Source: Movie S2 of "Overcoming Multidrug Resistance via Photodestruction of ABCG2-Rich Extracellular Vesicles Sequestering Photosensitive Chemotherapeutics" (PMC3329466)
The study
The authors work on drug-resistant human breast cancer cells that form extracellular vesicles (EVs) between attached neighbour cells. The EV membrane is shared with the cells that form it and carries the drug pump ABCG2, which concentrates certain drugs inside the EV. They test how light affects cells loaded with fluorescent, light-sensitive drugs.

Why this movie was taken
It repeats the light test in a second ABCG2-overexpressing line, flavopiridol-resistant MCF-7/FLV1000. Live cells were given C-1371 (10 µM, 24 h, 37°C), an imidazoacridinone that ABCG2 transports, so that it builds up in EVs. Green is the drug's own fluorescence; there is no separate marker for membranes, nuclei or other structures. Blue light (GFP+DsRED longpass filter, excitation about 470 nm) is on continuously and is both the treatment and the imaging light. Single panel, widefield Cell-Observer microscope, ×630, one image every 5 s for about 10 min. Scale bar 10 µm. No clock is printed.

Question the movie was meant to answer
During continuous blue light, what happens to the drug-loaded EV, and does the distribution of drug fluorescence in and around it change?

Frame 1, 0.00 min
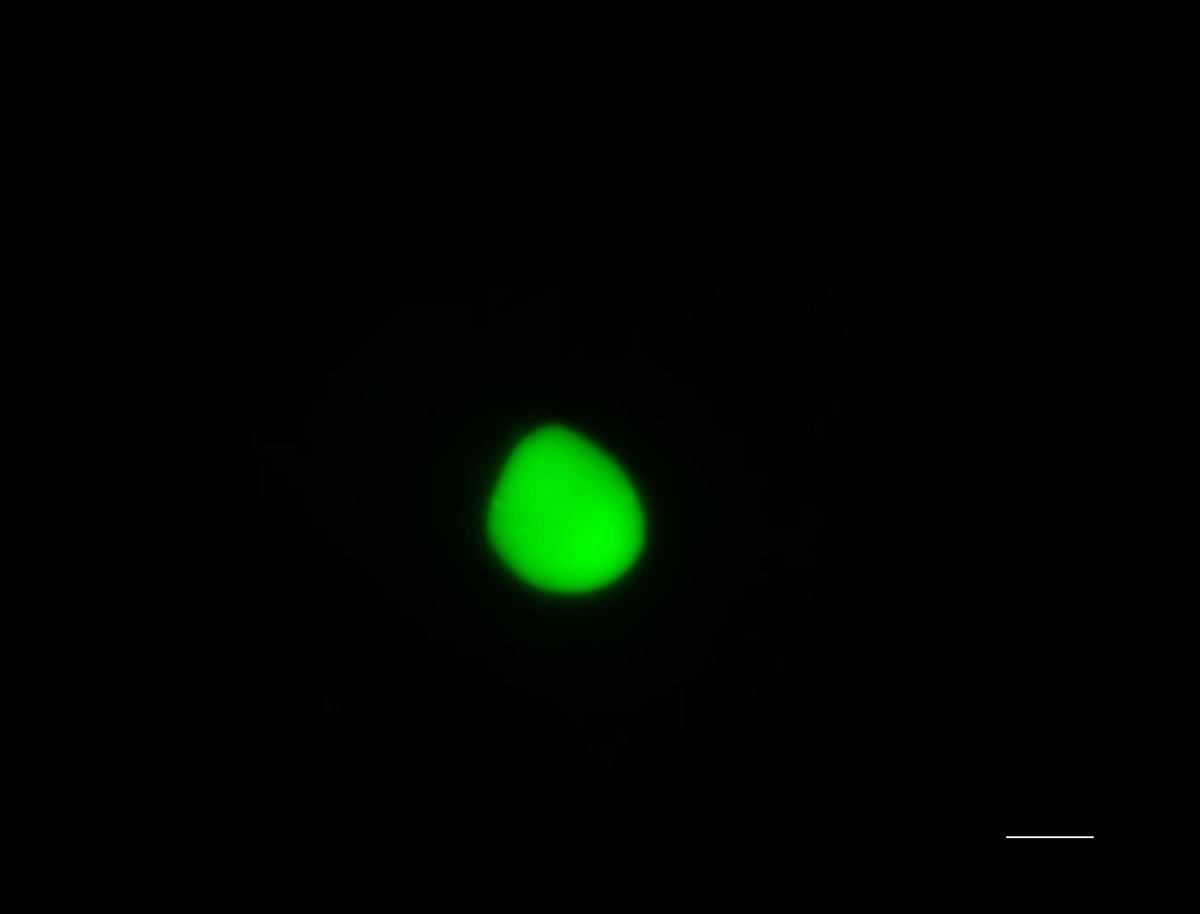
Neighbouring MCF-7/FLV1000 cells enclose a sealed lumen, the EV, between their apposed membranes, and ABCG2 in that shared membrane uses ATP to pump substrates such as C-1371 out of the cytoplasm and into it. This spares the cells, because the drug is held away from its intracellular targets, but it also stockpiles a photosensitiser behind a single membrane barrier. Blue light excites C-1371 to fluoresce and can probably also drive it to generate reactive oxygen species, which would oxidise membrane lipids and proteins. The experiment asks whether the barrier, and with it the sequestration, survives this.

At the outset the compartment is loaded and apparently intact. C-1371 fills one EV about 18–19 µm across with a smooth, sharply bounded outline, while the surrounding cells are almost dark, so after 24 h the drug is strongly concentrated in the lumen. The signal fills the interior rather than outlining a rim, as expected for drug in the luminal fluid; its slightly brighter broad side may simply reflect a deeper lumen there, since widefield sums light through the depth. The rounded form, tapering at one end, fits a fluid-filled space held under tension between adjoining cells, although those cells and their membranes are unlabelled here.

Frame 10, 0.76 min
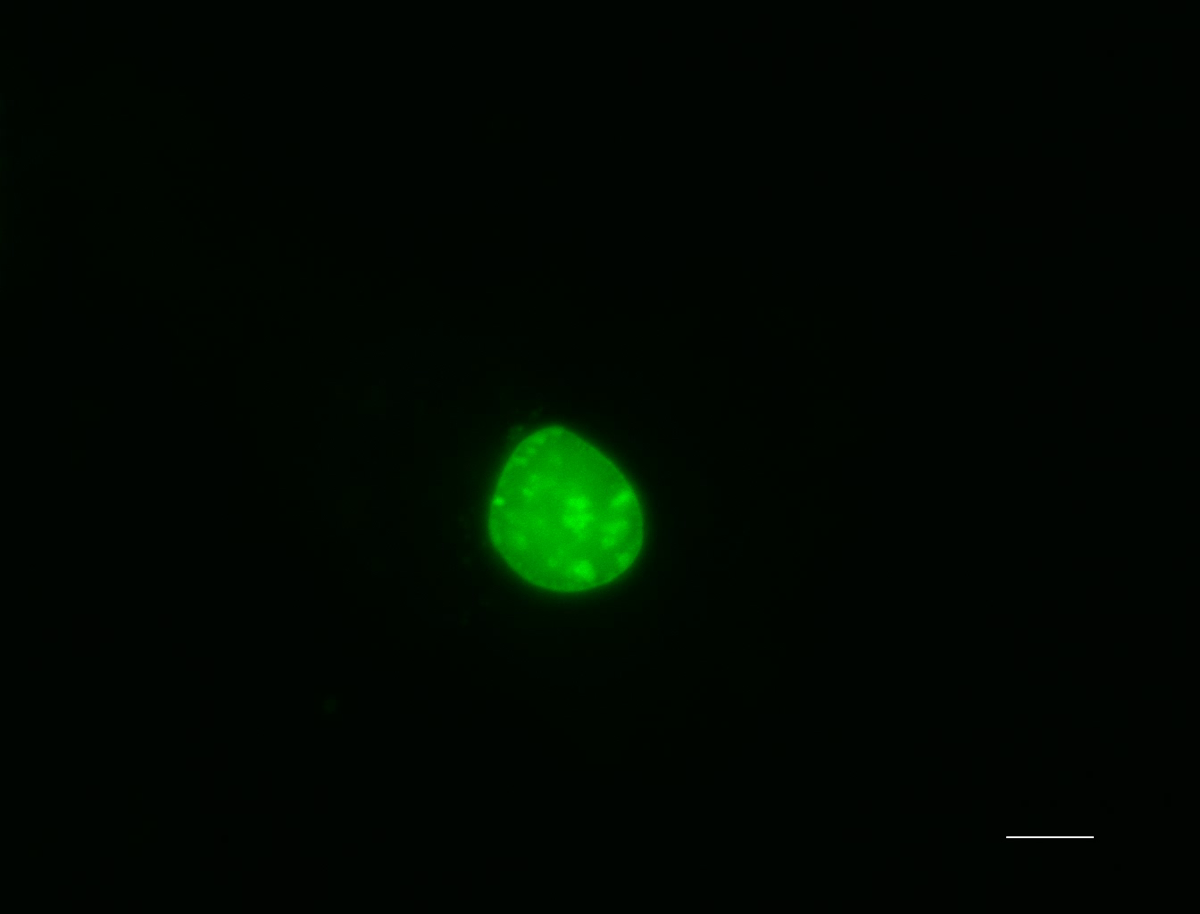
The EV is losing most of its soluble drug signal while its boundary holds. C-1371 fluorescence in the lumen falls gradually at first, then markedly between about 0.5 and 0.7 min. The display is rescaled to its brightest point in each frame, so the true loss is larger than it looks, several-fold when read against the background. The vesicle has only just begun to shrink, so it has not collapsed or visibly burst. Bleaching of drug in the luminal fluid, leakage through a photo-oxidised membrane, or both could explain the loss. The surrounding cells show no real gain beyond this rescaling, so no drug release into them is visible.

As the fluid signal drops, a thin rim and many patches stand out, beginning with spots on opposite edges. The patches hold their positions, so they are probably drug bound to membrane or to luminal material, unmasked as the soluble pool fades. Microvilli-like folds project into the lumen of EVs in related cells (PMC3025911) and could carry it. Light-induced aggregation or transfer onto oxidised membrane remains possible. Faint granules just outside the EV also become visible, perhaps drug-containing vesicles such as lysosomes in a neighbouring cell.

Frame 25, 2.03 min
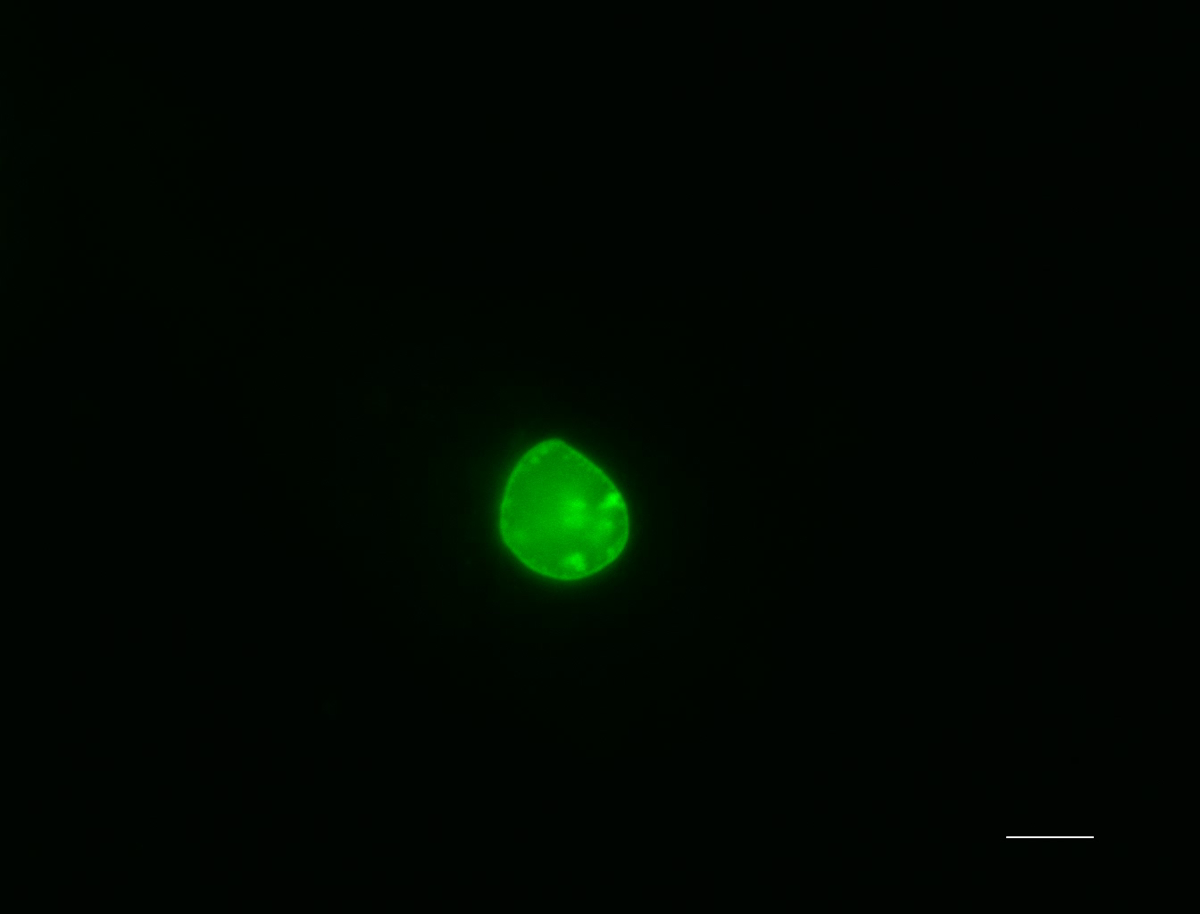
The EV now partly deflates, then holds at a smaller size. Between 0.76 and about 1.4 min it loses about 30% of its projected area, and its size changes little after that. The light-stressed wall has probably become leaky enough to lose luminal fluid and tension, although contraction of the neighbouring cells could also squeeze it. Losing water alone should concentrate C-1371, yet the lumen dims by roughly a further 40% as it shrinks, read against the background, so drug is probably also leaking, bleaching or being quenched.

Once the size settles, the fall reverses: the lumen regains about a third of its brightness between 1.4 and 2.0 min. Bleaching cannot do this, so some drug probably becomes more fluorescent or re-enters the fluid. The wall remains a continuous drug-stained rim, so the EV has not burst, and the size plateau suggests that the leak slowed or forces rebalanced. Many patches on one side disappear while a cluster on the other persists, so not all bound drug is stably anchored. The small granules outside the wall also fade, perhaps by bleaching or by emptying of drug-loaded lysosomes. The cells stay nearly dark, leaving the fate of the lost drug unresolved.

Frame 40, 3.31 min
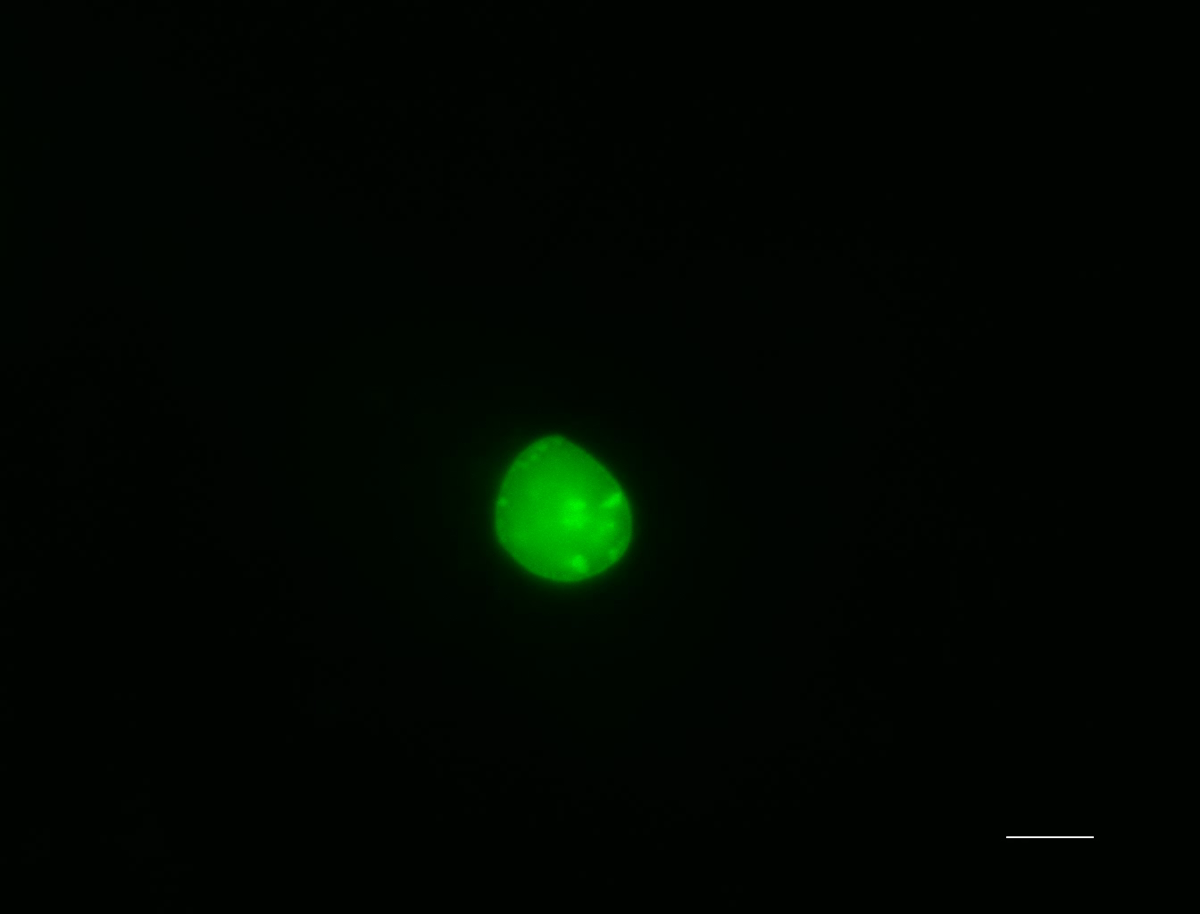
The EV is slowly refilling, and its drug fluorescence is recovering with it, so the dim, deflated state was a pause rather than an endpoint. It regains roughly 10% in projected area, much more slowly than it shrank. Water is probably entering again: a photo-oxidised wall that passes water and small solutes but retains macromolecules would swell osmotically. Relaxation of the neighbouring cells could also let it widen. Either way, the wall is still a barrier, which argues against a large open hole.

The lumen brightens by about 1.8-fold once the frame-by-frame display scaling is allowed for. A slightly deeper lumen cannot account for that much, and bleaching would do the opposite. Drug may be leaving bound or self-quenched states, responding to a changed luminal pH, or still being pumped in. The EVs of MCF-7/MR cells given the same drug and light show a similar dip and recovery, so this is probably part of the response rather than a quirk of this vesicle. The rim stands out less because the fluid brightens more than the wall. The patch cluster persists in place, and the surrounding cells do not yet clearly brighten.

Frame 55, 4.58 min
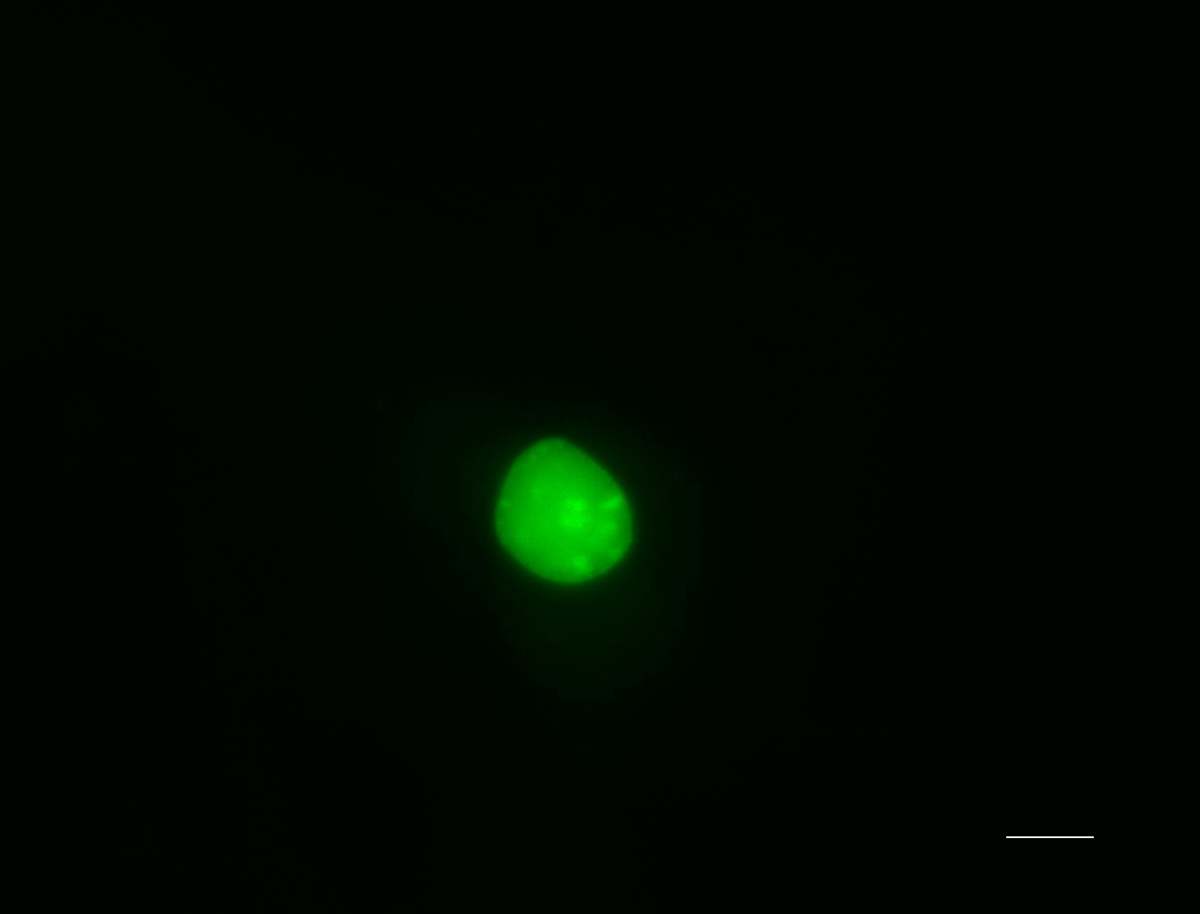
The drug barrier is now probably failing: C-1371 fluorescence appears in the cells on both sides of the EV while the vesicle stays whole. A haze develops beside the broad end from about 3.6–3.7 min, and by 4.4–4.6 min it reaches roughly 10–15 µm from the wall. A weaker, rounded haze rises beside the tapered end from about 4 min. The two are unequal and follow cell-like territories, whereas glare should surround the vesicle evenly, so they most likely mark drug in two adjoining cells. The slow, diffuse rise suggests permeation through photo-damaged membrane, perhaps with ABCG2 no longer able to return the drug, rather than a burst. Drug already in those cells could instead be becoming more fluorescent.

Refilling has stalled, so water flow and wall forces seem roughly balanced. The lumen's recovery has also levelled off at about the same time as the cells begin to stain, so small losses to the cells could now be offsetting it. The haze beside the broad end is still only about 6% as bright as the lumen, so most of the stockpile stays inside. The anchored patches keep their places but stand out less against the bright luminal fluid.

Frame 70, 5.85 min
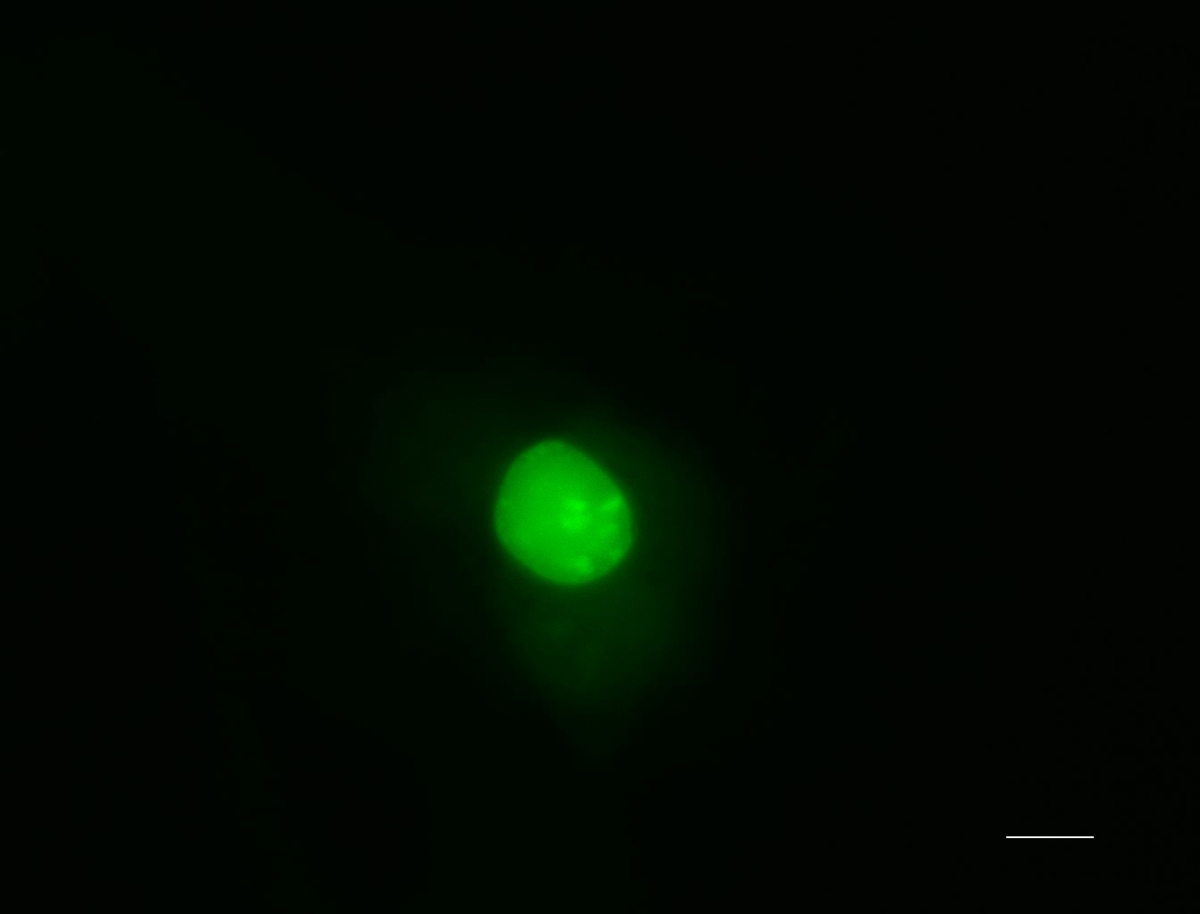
C-1371 keeps building up in both cells around the EV, and now the EV itself loses signal, which makes a failing drug barrier more likely. The haze beside the broad end nearly doubles without a sudden step, from about 6% to 16% of luminal brightness. It fills a tapering, cell-like territory reaching about 20 µm from the wall, with faint mottling by 5.4–5.85 min. Glare would not produce that shape or texture, so drug is probably spreading through cytoplasm and binding unevenly to organelles or other targets, though none is labelled. The haze beside the tapered end strengthens more slowly. Unequal wall damage, cell thickness or binding could explain the difference between the two cells.

The EV holds its size, with a sharp edge and its anchored patches in place. Its lumen dims by about a fifth against the background, a loss hidden by the display scaling. Drug leaving through a permeable but unbroken wall would dim the EV and brighten its neighbours together, as seen here, although bleaching could take part of the luminal signal. Light-induced brightening of drug already in these cells is still possible.

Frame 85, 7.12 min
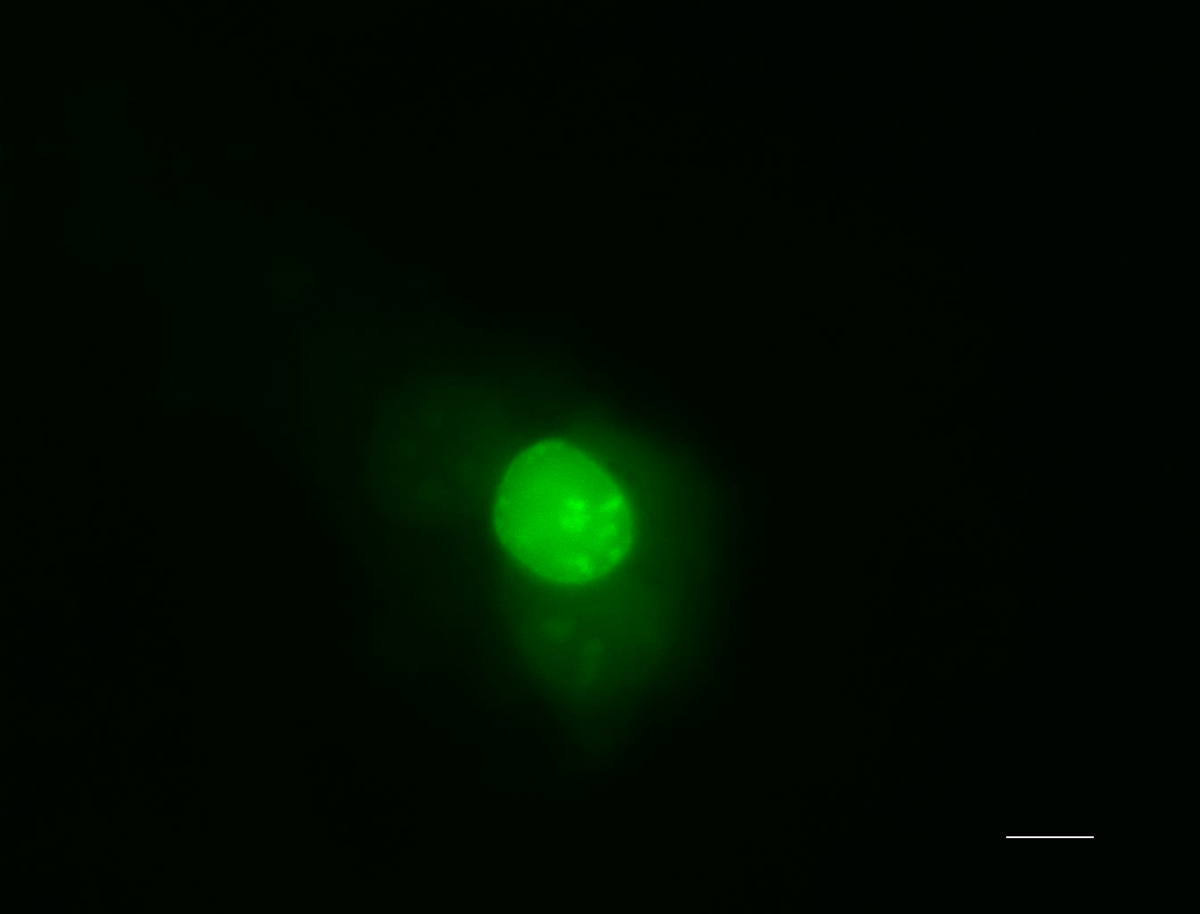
C-1371 keeps moving into the neighbouring cells while the EV runs down, and inside the cells it now collects at particular sites. The cell beyond the broad end reaches about a quarter of luminal brightness, and its mottling resolves into two or three fixed, brighter bodies a few micrometres across. Its gain is slower than before. The weaker haze beside the tapered end also strengthens into a rounded, faintly mottled territory about 15 µm wide. A related imidazoacridinone, C1311, intercalates into DNA and accumulates in both nuclei and lysosomes (PMC2362878), so these bodies could be nucleoli within drug-stained nuclei, or clustered acidic organelles. Without a nuclear or lysosomal marker, neither can be assigned. A very faint band with a few spots also becomes visible well beyond the tapered end, probably more distant cells.

The EV keeps its size, sharp edge and anchored patches, but its lumen loses about another quarter of its signal, judged against the background. Slow permeation out of a leaky but unbroken store, with binding trapping drug in the cells, fits better than rupture. Bleaching could add to the loss, and brightening of drug already in the cells to the gain.

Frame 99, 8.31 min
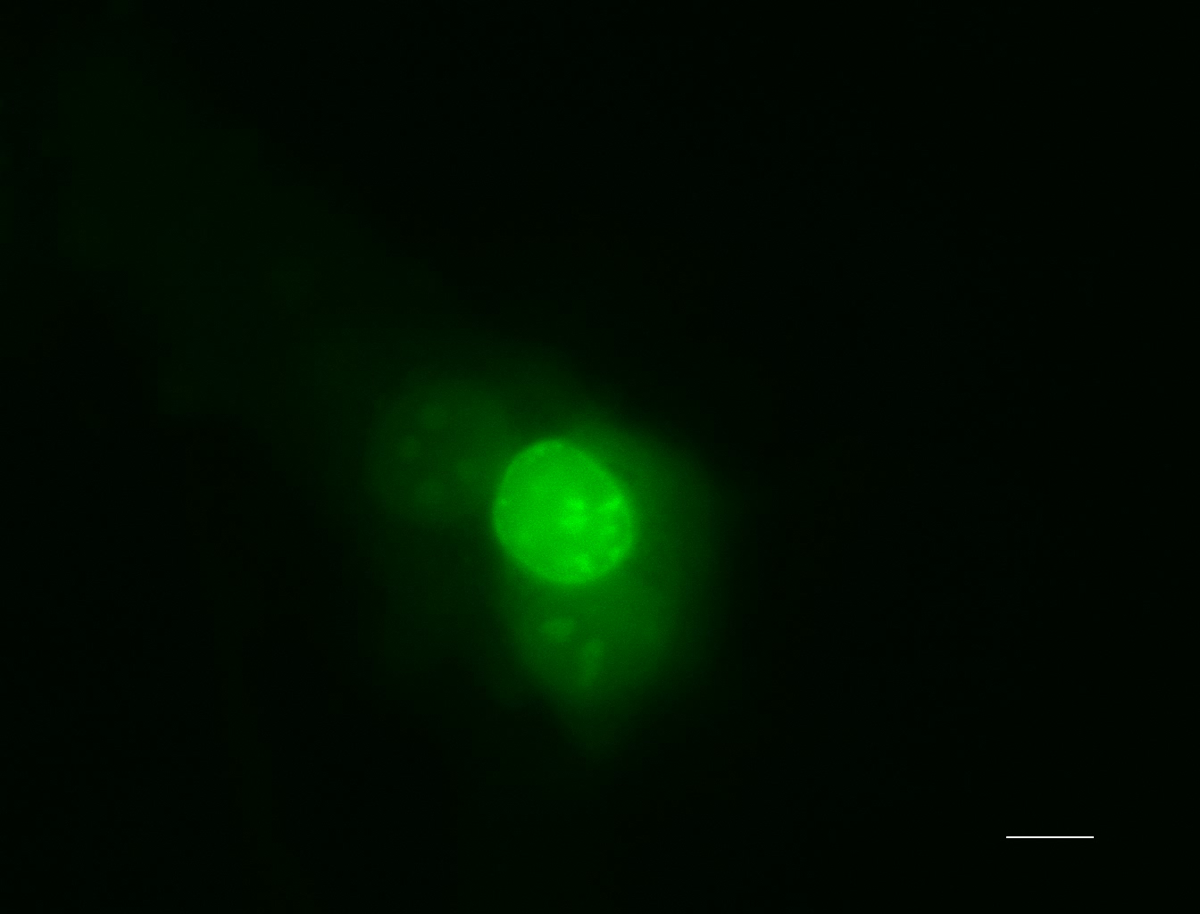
C-1371 is probably now staining the nuclei of both neighbouring cells. In the cell beside the tapered end, the rounded territory about 15 µm wide brightens and resolves into a disc holding about four separate, fixed bodies roughly 2 µm across. Beyond the broad end, the two main bodies sharpen in place, one oval and one elongated, while that cell's overall gain is now small. A few blunt, stationary bodies within a smooth disc look more like nucleoli in a nucleus than a cluster of lysosomes, so the nuclear reading gains weight. Some author-labelled nuclei in the companion MCF-7/MR movie with this drug also show a small round body brighter than the rest. Binding to DNA and nucleolar RNA could trap the drug there, but no marker confirms this here.

The faint band well beyond the tapered end, tens of micrometres from the EV, becomes clearer. More distant cells may be receiving drug, losing efflux and taking it from the medium, or brightening their existing drug under light.

The EV keeps its size, edge and patches, but its lumen goes on dimming, by about 10–30% against the background, while its rim begins to stand out again. Drug is probably leaving the fluid faster than the wall, without rupture.

